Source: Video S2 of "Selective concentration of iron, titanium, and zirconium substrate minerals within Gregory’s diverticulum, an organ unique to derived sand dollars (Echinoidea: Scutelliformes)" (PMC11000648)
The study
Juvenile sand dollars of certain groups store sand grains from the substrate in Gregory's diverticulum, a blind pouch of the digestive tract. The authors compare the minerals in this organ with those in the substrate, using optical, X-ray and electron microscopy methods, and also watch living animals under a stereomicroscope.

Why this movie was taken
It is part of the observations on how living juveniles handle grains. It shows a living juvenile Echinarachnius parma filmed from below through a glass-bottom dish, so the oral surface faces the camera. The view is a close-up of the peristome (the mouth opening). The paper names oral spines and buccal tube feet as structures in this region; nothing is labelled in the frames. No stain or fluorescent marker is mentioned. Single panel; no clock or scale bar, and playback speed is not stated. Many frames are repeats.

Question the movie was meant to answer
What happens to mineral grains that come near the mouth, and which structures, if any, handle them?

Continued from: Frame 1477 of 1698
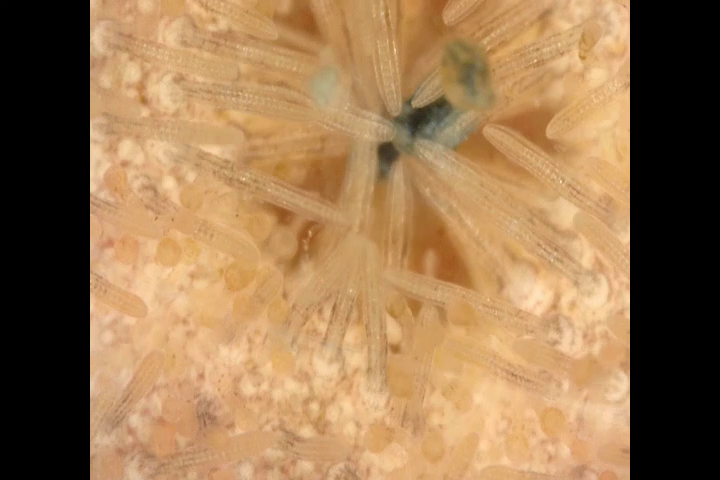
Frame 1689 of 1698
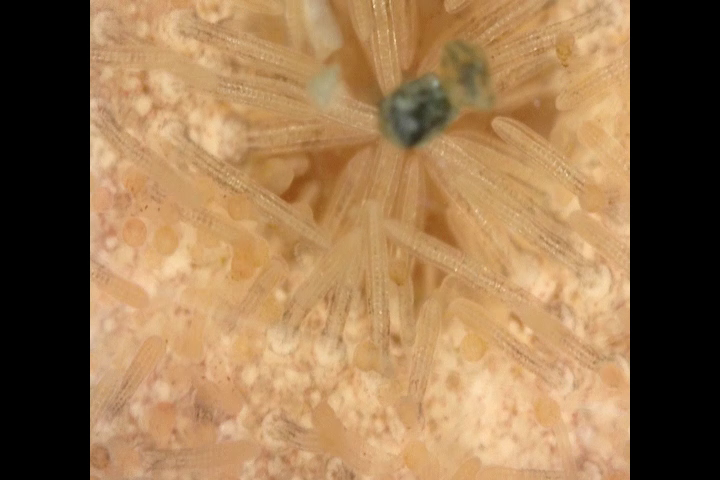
The animal loosens its hold on the faceted grain and lets it roll out from beneath the spine guard toward the glass, so this large grain is not taken in. Spines draw off it first, exposing its broad face. It then flips and shifts outward, with the spines behind it, before turning again to settle over the mouth. There it blurs like the grains on the glass and keeps its place beside them while the body creeps on slightly, with no spine across it; it has probably come to rest on the glass. Spines or hidden tube feet probably push it out; whether this is rejection or another attempt to reorient it is unclear. My idea that the animal was fitting it lengthwise into the entrance now looks doubtful.

A dark sliver shows at the centre, then briefly at one edge of the grain, and again at another edge shortly before the end. Something dark, the long grain or an earlier capture, is therefore probably still held behind it. A pale elongated grain appears among the outer spines, one of which lies along its flank, so particles still arrive. The movie thus shows spines and tube feet handling grains, but not ingestion.

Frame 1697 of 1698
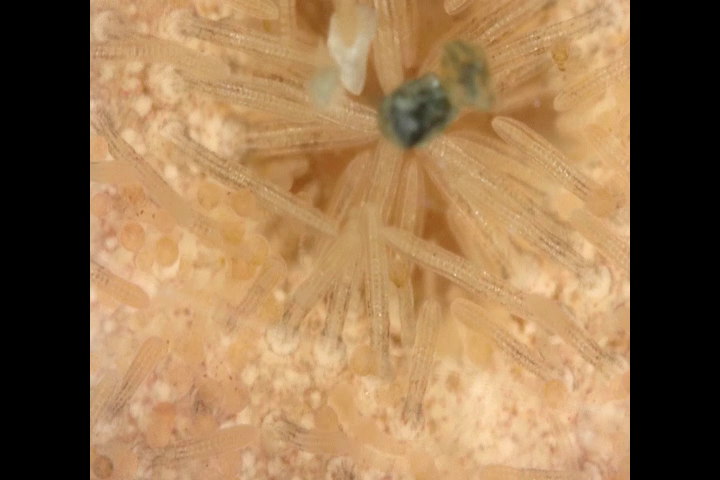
The animal is already bringing in another grain while the faceted one sits outside its guard. The pale elongated grain slips out from among the outer spines, moves quickly inward, turns its broad face to the glass, then slows and tilts slightly with its narrow end toward the mouth. A smooth, tapering tip overlaps its outer end once it turns. Its taper suits an out-of-focus spine, and a ribbed spine lay along the grain just before, but a tube foot could look similar, so which of them is moving the grain stays open.

The faceted grain does not move, even relative to the grains fixed on the glass. Spines lie behind it, so it may be resting against the glass instead of being actively held; this short pause cannot tell rejection from a lull. Elsewhere, tube-foot discs appear and shift between the spines, probably still searching. The movie ends with grains gathered, turned, clamped and released, but none clearly seen to be swallowed.

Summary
The juvenile's mouth region works as a grain-handling station. Soft tube feet probably supply most of the grip and pull, while hinged oral spines form a guard that opens, closes and clamps, presumably by basal muscles. The guard is empty at frame 1. By frame 149 a small dark grain is beneath it, and an oval grain is approaching. Spines part for the oval grain, then cage it (frames 257–333). A third small grain arrives by frame 529 and is rushed under the guard by 661. By then the first grain has faded from view in an open gap at the mouth's centre, and the other two are packed there by 737. The animal brings two large grains to the mouth by about 850, then clamps, loosens and turns them through 1477. It creeps across the glass in two main bouts (about 661–845 and 1222–1300), carrying its catch. By 1689 the faceted grain has rolled out from under the guard and probably rests on the glass, and the long grain is no longer identifiable, although dark slivers still show behind the faceted one. A pale grain is moving inward at the end (1689–1697).

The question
The movie answers this partly. Grains near the mouth are actively moved inward, turned, held under the guard and sometimes let out. Spines clearly take part: they part and close over the oval grain (257–333) and clamp the large grains (913–1129). Tube feet take part too, most clearly when a stalk stays joined to the large dark grain, lengthens and shortens (237–257), and when a tip caps the oval grain's outer end as it pivots (193–237). Buccal tube feet probably reach in at the mouth (about 352–418, 682–700, 1003–1144). This fits other sand dollars, in which oral spines and tube feet move food to the mouth (PMC13564506). Grains stuck to the glass stay put, which argues against drift. Swallowing is never clearly seen; the first grain's fading by 661 is the best candidate. Mineral selection and storage in Gregory's diverticulum cannot be judged.

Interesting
1. The guard opens locally. Spines facing a grain part while others hold (257–281, 785–845), which could be a contact reflex coordinated by local nerves. I am confident of the local opening, but not of its trigger. Touching single spines or tube feet with a probe, with and without local anaesthetic, would test it.

2. The animal repeatedly turns large grains and lets one out (845–1689). This could be assessment of size, shape or surface, failure to fit them in, or grazing: juvenile sea biscuits rasp organic material off larger sand grains with the lantern (PMC2842294), so a grain might be turned, scraped and dropped. I am confident of the turning, but unsure that the release is rejection. Offering grains matched in size but differing in mineral, and the reverse, each with and without a surface film, then scoring their fates and imaging the gut by micro-CT, would separate these.

3. The animal creeps while carrying its catch (661–845, 1222–1300), so locomotion and grain holding can run together, perhaps letting it forage continuously. The large grains' turning after 1300, however, comes once the body has nearly stopped. I am confident that moving and holding overlap, but not of the benefit. Tracking spines, tube feet and capture rates in moving and stationary juveniles would test it.

